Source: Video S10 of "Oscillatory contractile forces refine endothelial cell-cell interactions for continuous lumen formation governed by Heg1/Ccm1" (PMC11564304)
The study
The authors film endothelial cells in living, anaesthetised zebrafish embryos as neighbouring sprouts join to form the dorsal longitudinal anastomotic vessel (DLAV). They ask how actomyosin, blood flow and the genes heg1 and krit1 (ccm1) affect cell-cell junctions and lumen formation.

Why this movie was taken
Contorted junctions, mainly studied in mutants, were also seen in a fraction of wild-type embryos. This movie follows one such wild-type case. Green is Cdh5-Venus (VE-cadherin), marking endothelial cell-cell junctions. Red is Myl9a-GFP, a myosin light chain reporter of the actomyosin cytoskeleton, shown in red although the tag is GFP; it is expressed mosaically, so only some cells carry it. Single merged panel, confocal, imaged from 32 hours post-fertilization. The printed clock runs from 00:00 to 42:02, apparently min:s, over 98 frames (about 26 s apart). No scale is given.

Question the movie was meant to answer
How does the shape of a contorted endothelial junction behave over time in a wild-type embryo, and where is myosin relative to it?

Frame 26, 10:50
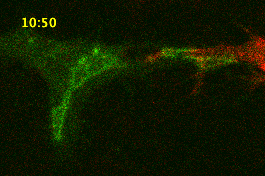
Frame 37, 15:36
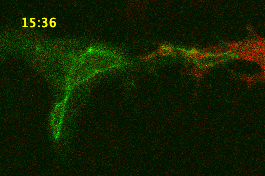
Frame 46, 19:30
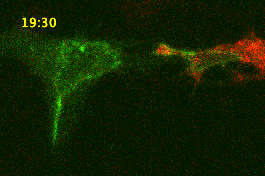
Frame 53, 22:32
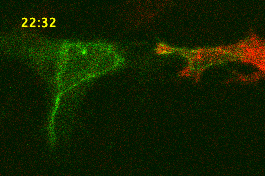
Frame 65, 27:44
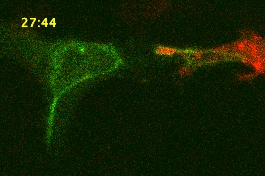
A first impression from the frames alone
The junction corner rises and sharpens together with a broad Myl9a-rich foot, in repeated rounds. Seen: the VE-cadherin corner drops as the foot forms (about 09:32 to 19:30), rises as the foot shrinks (22:32 to 27:44), sharpens as it gathers again (about 30:20 to 32:30) and persists as Myl9a loosens (42:02). It outlives each thin process that grows from it. Known: myosin II can tense junctions, and Myl9a reports myosin location, not force. Inference: a contractile or adhesive patch of cortex may locally deform the junction in slow pulses, so contortion would be a local, reversible mechanical state and not only a mutant defect. The shape left at 42:02 suggests adhesion or slow relaxation may hold it without strong myosin.

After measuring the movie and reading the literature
A junction corner beside a cell foot
In one living zebrafish embryo, a corner in the seal between two vessel cells formed beside a broad foot of one cell and was still partly there when most of the foot had gone, but the two did not move in step, and the corner's largest drop coincided with a jump of the whole picture.

First, what speaks against the finding. Corner and foot change in the claimed direction in 5 of 8 spans by raw height and in 4 of 8 by three other references, about chance. The experiments that would test cause, cutting the foot or inhibiting myosin, cannot be run on a movie, and none of four other movies has the needed labels.

The structure itself is real. At the base of the bridge the Myl9a-positive cell puts out a ventral foot, and the VE-cadherin line bends beside it; the bend survives subtraction of red bleed-through.

The cycle is not. The corner's largest drop occurs in one frame, 45 to 46: 4.3 px against a usual 0.47. In that frame the distant left pocket also changes outline, narrows and shifts. The Myl9a cell's second process stays put, so this is not a rigid shift; refocus, tilt or missing time could do it, and a projection cannot say which.

Elsewhere the corner deepens at 20-28 before most of the foot forms; the foot then grows 81% while the corner rises. At 53-62 both retreat, under every reference: the best case for the first reader. At 90-94 the foot loses 47% while the corner deepens by raw height. The whole-movie correlation near 0.7 vanishes on detrending within each half, although a bridge-top reference brings it back after frame 46. Correlation also missed the paper's known left-loop event, so it is a weak detector.

Foot Myl9a stays below cell-body level, so cytoplasmic thickness can explain it; the left loop, highlighted by the authors, reaches 2.2 times bridge (Fig. 5D).

Persistence is partial. At the end the foot is 1.0 px wide at the test line, while depth is 4.3 against 2.5 px at first and chord depth 7.1 against 4.1. Below the bridge top it is 17.5 against 16.5, within scatter, and foot red has not returned to its starting level.

The source paper already reports reversible wild-type contortion, pulsed junctional myosin and a distal myosin population outside rings; Fig. 7A draws a bent junction straightened by myosin. Earlier work from the group described oscillating junction-based lamellipodia, median 6 min.

Best reading, about 60%: a junction bending with a protruding cell edge, enlarged by a recording break. This is inference. What is left as new is one ventral corner in one contact that may partly outlast its foot. An uninterrupted 3D recording with a volume marker would decide it.

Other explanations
1. A contractile Myl9a patch deforms the junction in slow pulses (the first reader). For: 53-62 under all four references; 82-89 under three of four. Against: 4-5 of 8 spans, no foot-specific enrichment, no force data. About 12%.
2. A junction-based lamellipodium anchors distally and draws the junction out. For: same vessel, median oscillation about 6 min, corner partly outlasting the lobe. Against: those run along the vessel axis, this foot points ventrally, and no distal double junction was resolved. About 15%.
3. Rotation, refocus or missing time only. Explains 45/46; does not explain the deepening at 20-28 or the gradual 53-62 recovery. About 12% as a complete explanation, very likely a contributor. The stationary second process argues against a rigid shift.
4. Bleed-through: real but too weak; the corner survives subtraction. About 1%.

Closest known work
PMC11564304 (source, opened): nearest. Same movie; reversible wild-type contortion, pulsed local Myl9a, distal myosin beside elongating junctions. It does not describe the ventral corner or whether it outlasts the foot.
PMC6119192 (Paatero 2018, opened in part): oscillating junction-based lamellipodia in the DLAV, median 6 min, VE-cadherin anchoring proposed. Same: protrusions that reshape junctions. Differs: along the vessel axis.
PMC11550478 (Yin 2024, passages opened): Myl9a and Rasip1 at patches and rings; a different question.
PMC5738342 and PMC5680264: abstracts only, leads not tests (junction-associated lamellipodia; VE-cadherin tension sensor).
Left as new: only a ventral corner in 1 wild-type contact that partly outlasts its foot.

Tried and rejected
A foot mask starting at the junction edge was rejected, because a deeper corner cuts foot area; replaced by a fixed box normalised to bridge red. First corner tracker jittered; half-maximum contour used, checked by ridge tracker (r = 0.93). Late angles rejected as unstable. Positive control on the left loop: it thins from 11 to 6 px while red rises to 2.2 times bridge, so the known event is visible, but its linear correlation is only 0.18 (p 0.30): correlation failed as a detector, so my near-zero correlations are weak negatives and the span table carries the judgement. My earlier statement that persistence was confirmed was narrowed after four references disagreed. S3 angular test kept only as weak evidence.

